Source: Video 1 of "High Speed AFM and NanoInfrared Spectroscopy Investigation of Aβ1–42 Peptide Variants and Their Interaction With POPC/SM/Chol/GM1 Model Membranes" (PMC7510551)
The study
The authors use high-speed atomic force microscopy (HS-AFM) and nano-infrared spectroscopy to study three Aβ1–42 peptides (wild type, L34T and the oligomer oG37C) and what each does to artificial lipid membranes. No cells are involved.

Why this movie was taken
It appears to be the control without peptide (the file has no descriptive caption, and the text also cites Video 1 once for a peptide experiment, so this is not fully certain). A supported membrane of sphingomyelin, POPC, GM1 and cholesterol (20/20/40/20 by weight), one to four bilayers thick (about 5–20 nm), lies on mica in buffer and is scanned in tapping mode at room temperature. There is no fluorescent marker: colour shows surface height, normally brighter for higher. Where possible the authors chose areas at the membrane/mica border; features in this field are not individually labelled. Single panel; the printed clock runs from 1 s to 999 s. No scale bar is visible.

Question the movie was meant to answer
Does scanning by the AFM tip itself affect the integrity or behaviour of the membrane over time?

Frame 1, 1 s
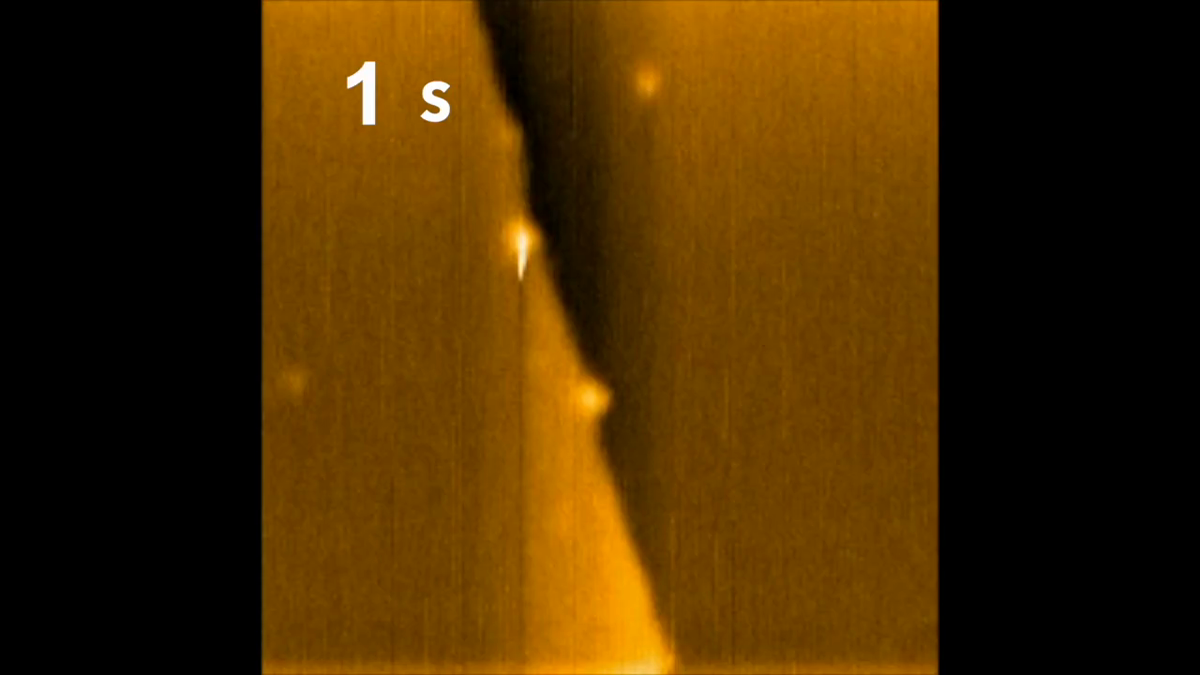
This is a cell-free membrane: sphingomyelin, cholesterol, POPC and GM1 assembled into bilayers on mica, with a thin water layer usually separating lipid from mineral. In related mixtures, cholesterol packs with sphingomyelin into ordered, raft-like membrane that GM1 tends to join, while unsaturated POPC keeps its surroundings more fluid. At a free border, lipids probably curve over to hide their tails from water; the energetic cost of that rim, the line tension, favours a short, smooth edge. Adhesion to mica opposes retraction and can drive spreading.

If this is the peptide-free control, the experiment asks whether the tapping tip alone can tear, push or thin this sheet, or help it spread.

At the start, the membrane holds a continuous, nearly straight border, with the higher sheet stepping sharply down to what is probably bare mica, though a thinner bilayer stack is possible. Line-by-line levelling probably exaggerates the step locally and evens out brightness far from it. No holes or distinct lipid domains are resolved within the sheet. Two raised particles sit at the border, one bulging past it, with fainter ones on each side; they may be small vesicles or lipid aggregates, and could locally pin the edge. One frame cannot yet show whether the border is stable.

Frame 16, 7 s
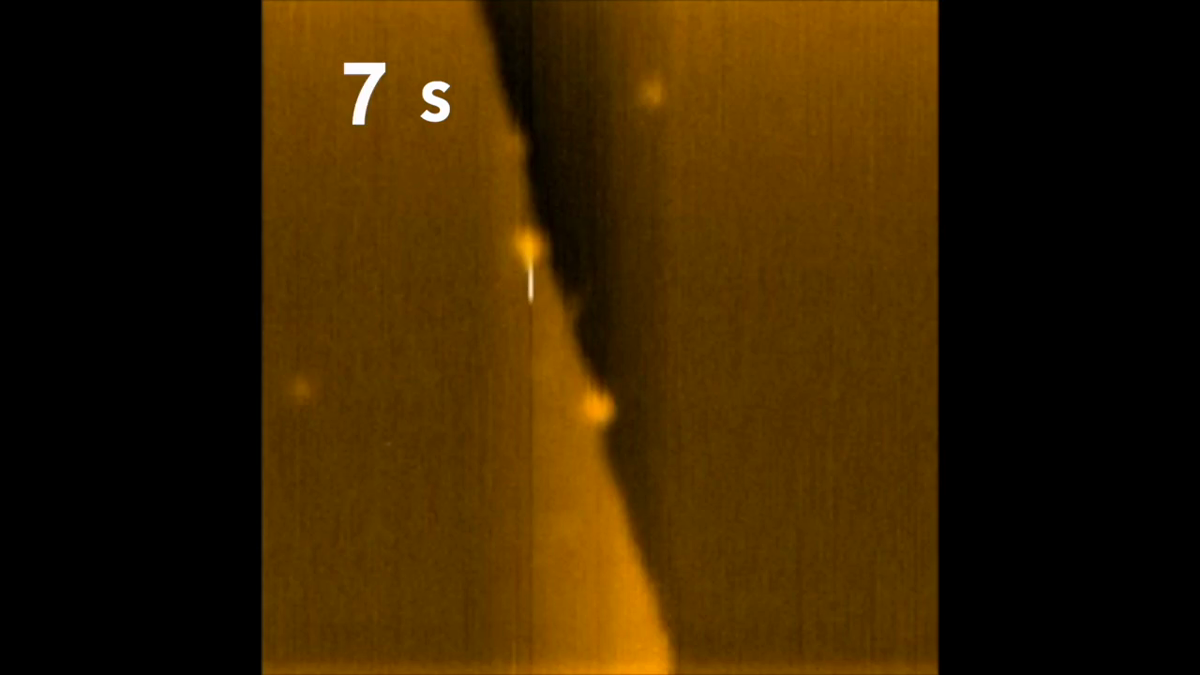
The membrane mostly holds its border over these six seconds. The edge, both border particles and the fainter particles on either side all shift by about the same small amount, which is stage drift rather than lipid flow. The particles keep their places along the edge, so they are probably stuck to the sheet or the mica, and tapping has not dislodged them or opened a visible hole.

One local change stands out. Between the two border particles, faint specks show on the lower ground beside the edge at 4 and 5 s, and by 7 s the border carries a small, blurred bump there. A scrap of lipid may be loosely held and moving during the scan before joining the rim, or the sheet may be starting to push out a lobe. The tip could also have nudged material there. Line tension should smooth away so small a bump unless adhesion or fresh lipid sustains it, so its persistence matters.

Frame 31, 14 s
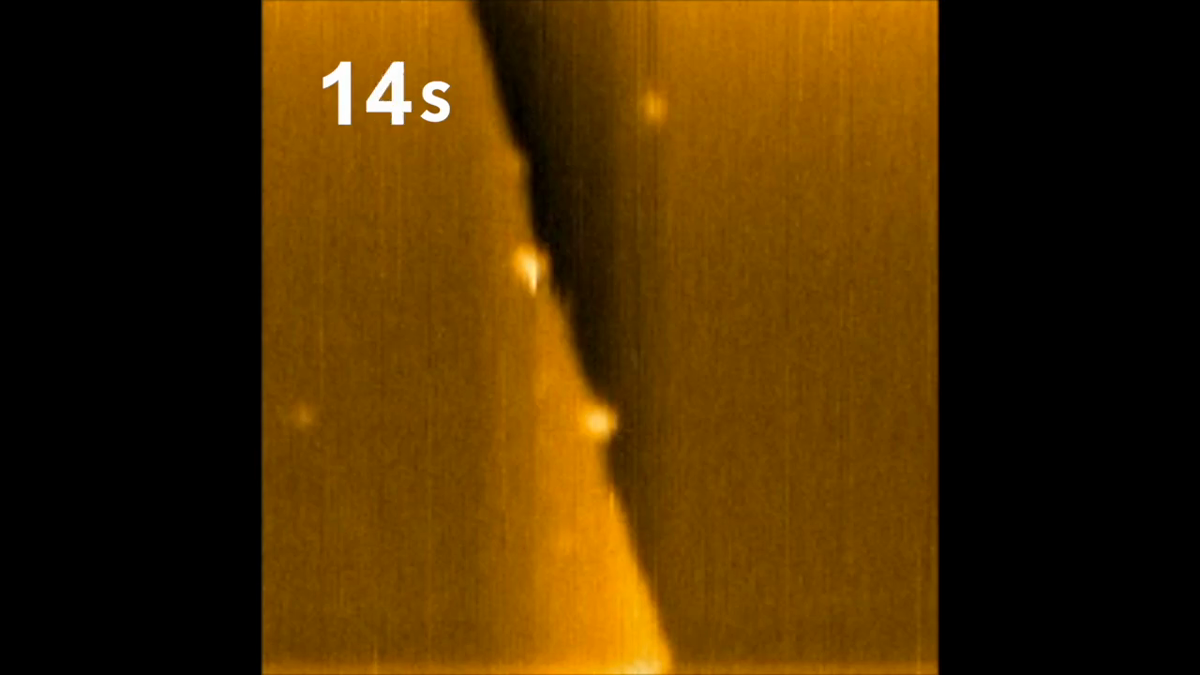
The membrane still holds its border, and most of the unrest is in the short stretch of rim just below the upper border particle. The lump seen there at 7 s did not settle into the sheet, which argues against the growing lobe I suggested. Specks lie just off the edge again in the single scan shown at 9 and 10 s, and by 12 to 14 s the rim is merely ragged close to the particle. This is probably a scrap of lipid, or a floppy flap of the edge, held loosely by mica or the rim and moving faster than the scan can follow. Repeated tapping could also be jostling it. At 12 s the rim below the lower particle is streaked as well, but so is the ground beyond it, and only small flecks remain by 14 s, so poor tip tracking in that one scan is the simpler reading there.

A small shoulder above the upper particle persists, moving with the particles and the edge as the stage drifts. Line tension should flatten such a kink in a freely fluid rim, so the edge is probably pinned there or slow to relax. The sheet looks brighter at 14 s, but so does the lower ground, so the height scale has changed rather than membrane thickness.

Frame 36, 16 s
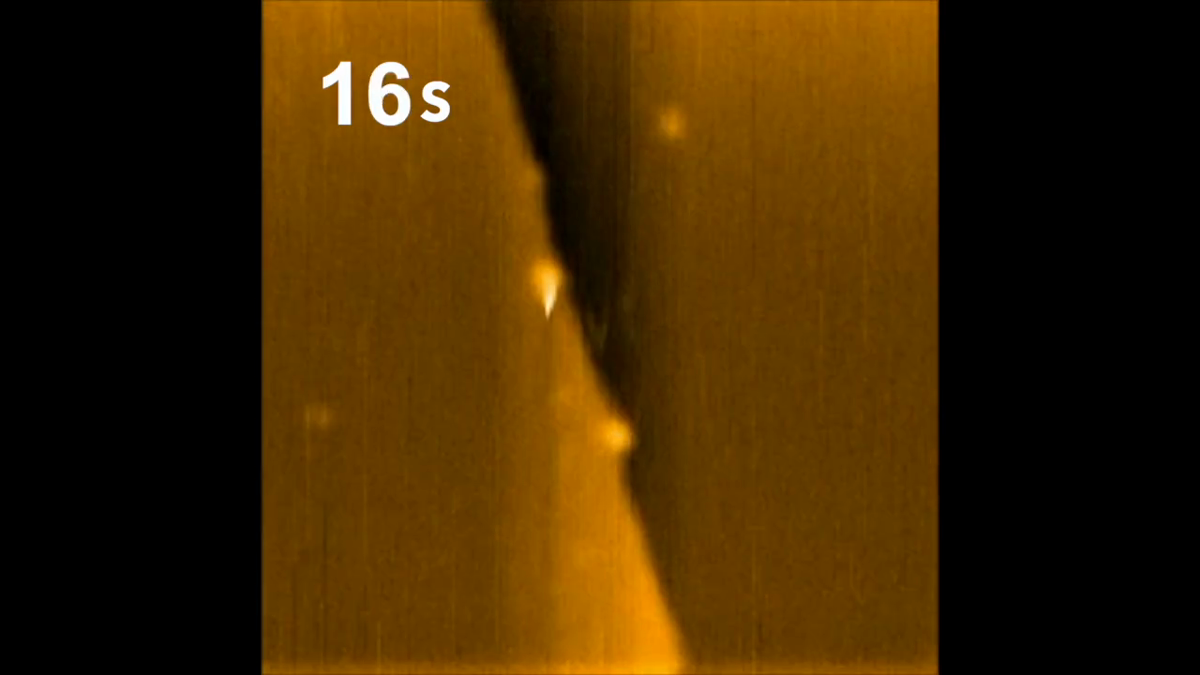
The membrane edge is smooth again below the upper border particle, where it was ragged at 14 s, and a faint V-shaped speck now lies on the lower ground a short way off. This repeats the earlier alternation between roughened rim and detached specks, which fits a small scrap of lipid repeatedly touching and leaving the edge, though one scrap cannot be traced between frames. With the scrap gone, line tension would keep the bare rim straight.

The upper particle's bright taper is longer than at 14 s but shorter than at 7 to 12 s. Because it runs along the scan lines and changes length from scan to scan, it probably reflects the tip lagging as it comes off a tall or soft object, rather than lipid flowing out.

Both border particles and the shoulder keep their places along the edge as the field drifts. The faint particle on the sheet shifts less along the scan lines, probably from uneven drift during the scan, though slight sliding is possible. Tapping has opened no visible hole.

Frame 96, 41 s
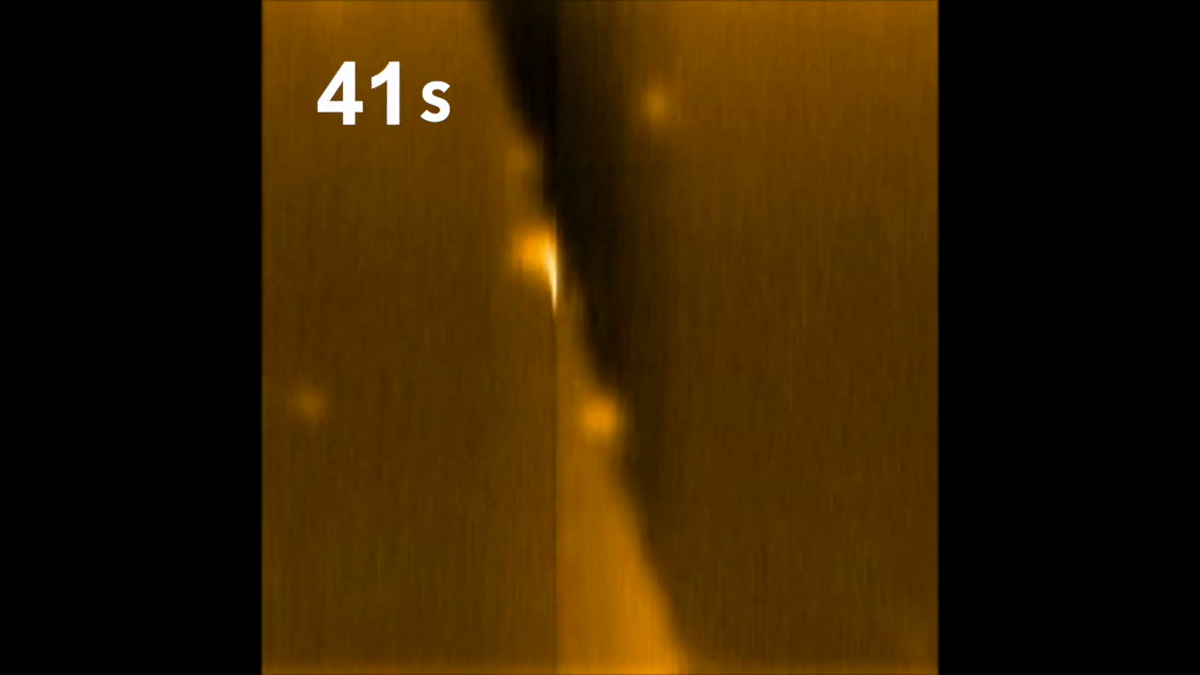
The membrane's rim now appears farther out over the lower ground, but a blunter tip probably explains much of this. At 16 s both border particles and the shoulder above them sat at the rim; now a narrow strip of sheet separates each from it, and the gap to the faint particle on the lower ground is about 4% narrower. Drift alone would not change these spacings. The change sets in mostly between about 20 and 30 s. Over the same seconds the faint particles on both sides, well away from the rim, also broaden by roughly a fifth or more, as does everything raised when the tip wears or picks up lipid. A step as tall as the rim should widen at least as much.

The membrane may still have begun to creep, with adhesion to the mica outweighing line tension and lipid flowing past particles that hold their places, possibly fed from thicker stacks. This sequence cannot separate such spreading, spontaneous or helped by tapping, from the tip change.

The rim is softer and shows ragged flecks, first below the lower particle and later beside the upper one. The shoulder now resembles a small raised patch inside the edge, making my idea of a pinned kink less likely.

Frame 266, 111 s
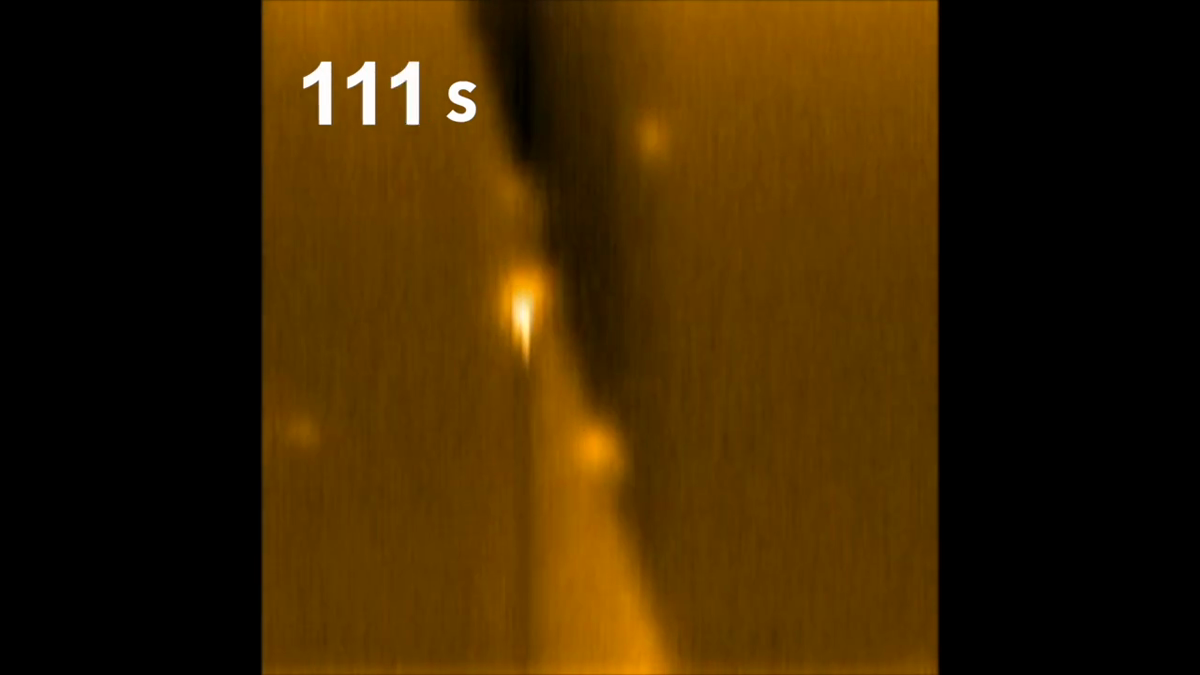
The membrane edge now mostly holds its ground, which weakens my idea of steady spreading. Once drift is allowed for, the rim at 111 s keeps about its 41 s distance from the lower particle and from the faint particle on the low ground. Adhesion and line tension may be nearly balanced, or the earlier advance came largely from the tip.

The strip beside the upper particle looks wider, but reversibly: the particle sits farther from the rim at 52 and 64 s, reaches it again at 76 s, then sits back. It is probably a soft, tethered vesicle or aggregate that shifts or deforms under tapping, though changing tip tracking could also do this.

Flecks still come and go along the rim between and beside the border particles, so loose lipid persists there. The faint particle on the sheet seems much nearer the edge in the scan shown at 51 and 52 s, but it need not have moved. The scan before it carries a disturbed line, and the other features are displaced too, by a different amount. The scan area probably shifted after the tip had passed that particle. By 54 s all the spacings are back to normal. No hole has opened.

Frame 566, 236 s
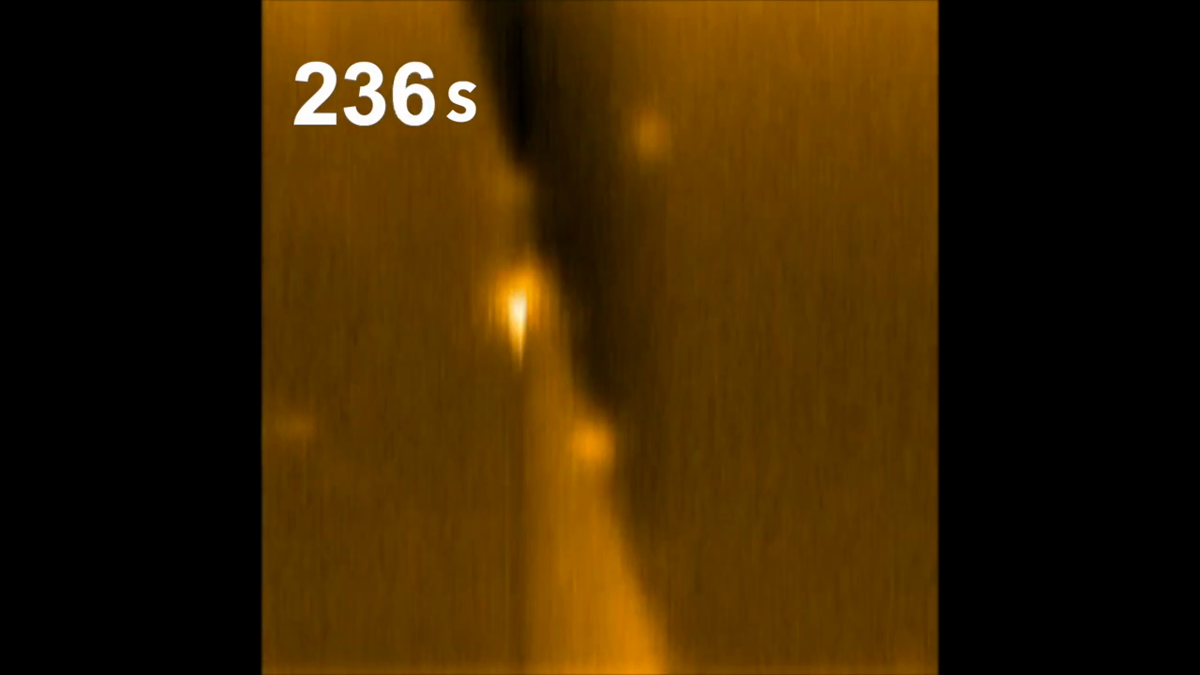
The membrane stays close to balance for these two minutes: the border keeps its line relative to the particles, and the gap to the faint particle on the lower ground changes little once uneven drift is allowed for. Continued outward creep at the rate I suggested at 41 s should have visibly narrowed that gap, so the early advance was a brief adjustment or partly a tip effect.

The loose stretch of rim between the border particles remains the exception. It lies close against the upper particle at 133 and 153 s, becomes ragged with a fleck just off the edge at 174 s, then bows out slightly through 194, 216 and 236 s. Loose lipid may have joined the rim there, with adhesion to the substrate holding the bulge against line tension. However, this strip widened and shrank before, so reversible flexing or imperfect tip tracking remains possible. Repeated scanning has neither dislodged the particles nor opened a visible hole.

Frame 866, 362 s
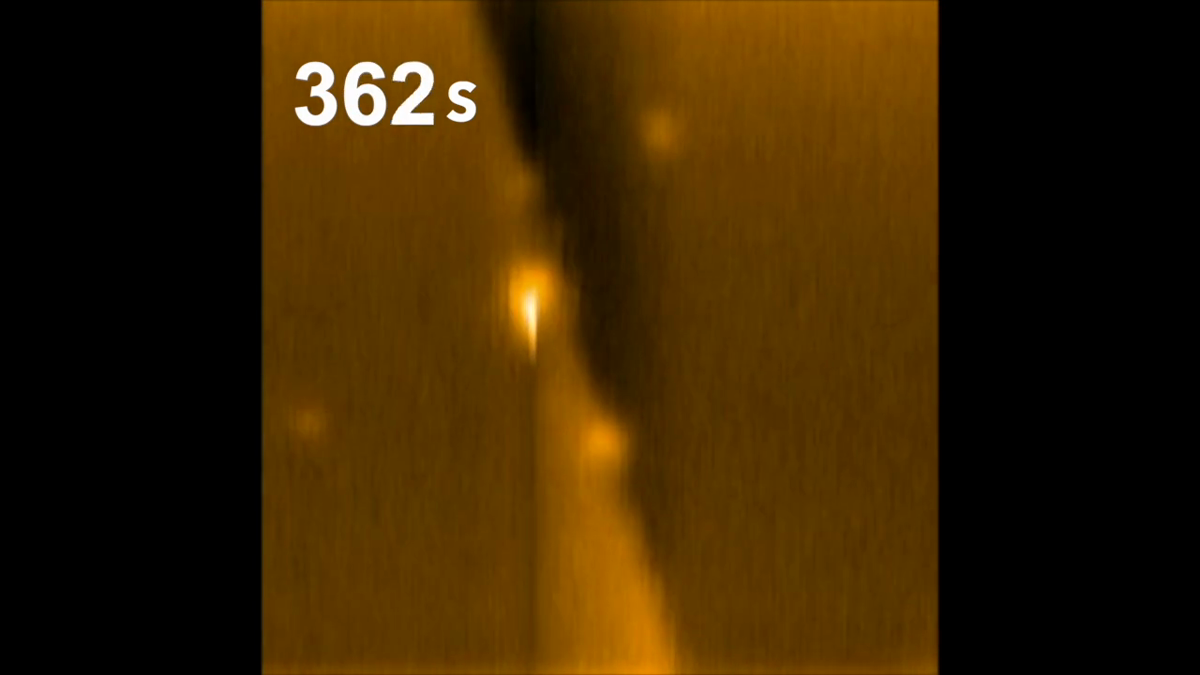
The membrane remains near balance between adhesion and line tension: over these two minutes the rim and particles shift together with drift, and the gap to the faint particle on the lower ground does not narrow. The local bulge I noted at 236 s was not a lasting gain of lipid. By 258 s the upper particle again reaches the edge, and a strip of rim reappears beside it by 278 s.

The unsettled stretch also extends above this particle, toward the shoulder. The rim is notched there at 258 s, streaky at 278 s, smoothly filled at 342 s and streaky again at 362 s. Just above the lower particle, the rim also puts out a rounded bump at 342 to 343 s, present in more than one scan and gone by 352 s. Such reversals fit a soft flap, or loosely held lipid, shifting faster than the scan can resolve it; near the tall upper particle, disturbed tip tracking could also contribute, but the bump lies well away from it. Tapping may excite this motion, but about six minutes of scanning has produced no visible hole, lasting retraction or particle detachment, evidence that any tip effect is local and mild.

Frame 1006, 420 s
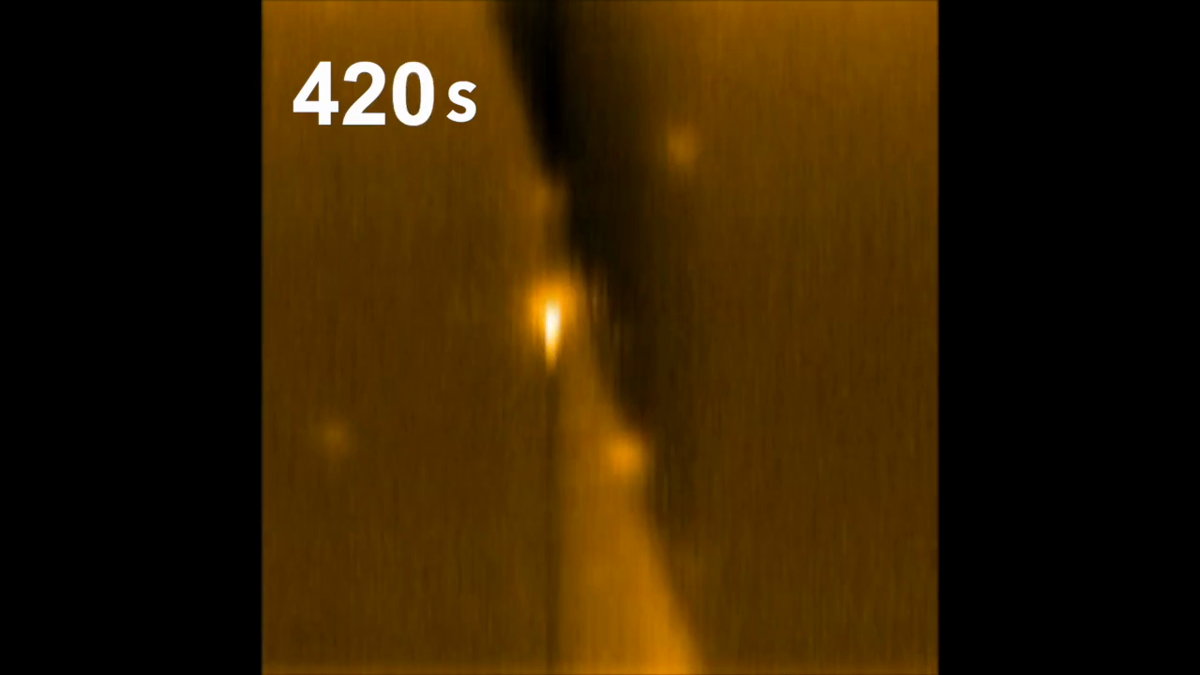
The membrane stays in balance for this further minute, with the rim, both border particles and the faint particle on the lower ground shifting together by nearly the same amount. Neither spreading nor retraction is building up, which fits adhesion to the mica holding the sheet where line tension would otherwise pull it in.

Beside the upper particle, the loose stretch keeps changing shape. The rim is fairly smooth at 382 s, pushes out a small ragged projection at 392 s, is nearly smooth again by 412 s, then has streaky flecks just off it at 420 s. These are not phases of a regular cycle: each scan takes about two seconds, and the rim here seems to keep its position for only a few scans, so pictures ten seconds apart are nearly independent samples. Fainter streaks also lie off the edge below the lower particle at 420 s. Lipid that truly joined the bilayer should stay, so this is more likely a weakly held scrap or flap, perhaps jostled by the tip.

The raised shoulder persists, and no hole opens in the sheet.

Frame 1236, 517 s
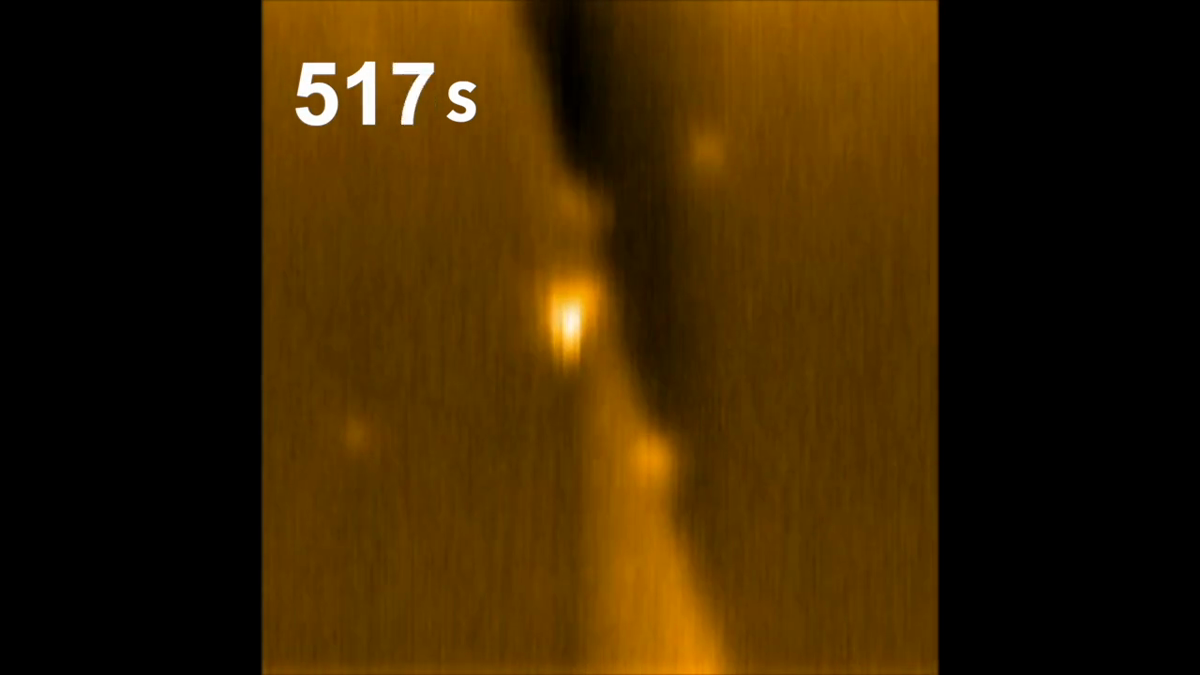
The membrane still neither spreads nor retracts overall. Away from the upper particle, the rim shifts by the same amount as the lower border particle and the faint particle on the low ground, which is drift, so adhesion still holds the edge against line tension.

The restless stretch has changed where it bulges. Above the upper particle, the shoulder pushes outward relative to its neighbours at 485 s, falls back by 500 s, and stands out again at 517 s as a small lobe, while the rim below it is smooth. This reversal favours a loosely attached flap or scrap of lipid over bilayer permanently added to the edge, though the lobe could yet persist.

The upper particle now lies slightly farther behind the rim, and its peak is split at 485 s, streaked at 500 s and broad at 517 s. It is probably a soft vesicle or aggregate that rocks or deforms under tapping, although unstable tip tracking could look similar. No hole opens in the sheet.

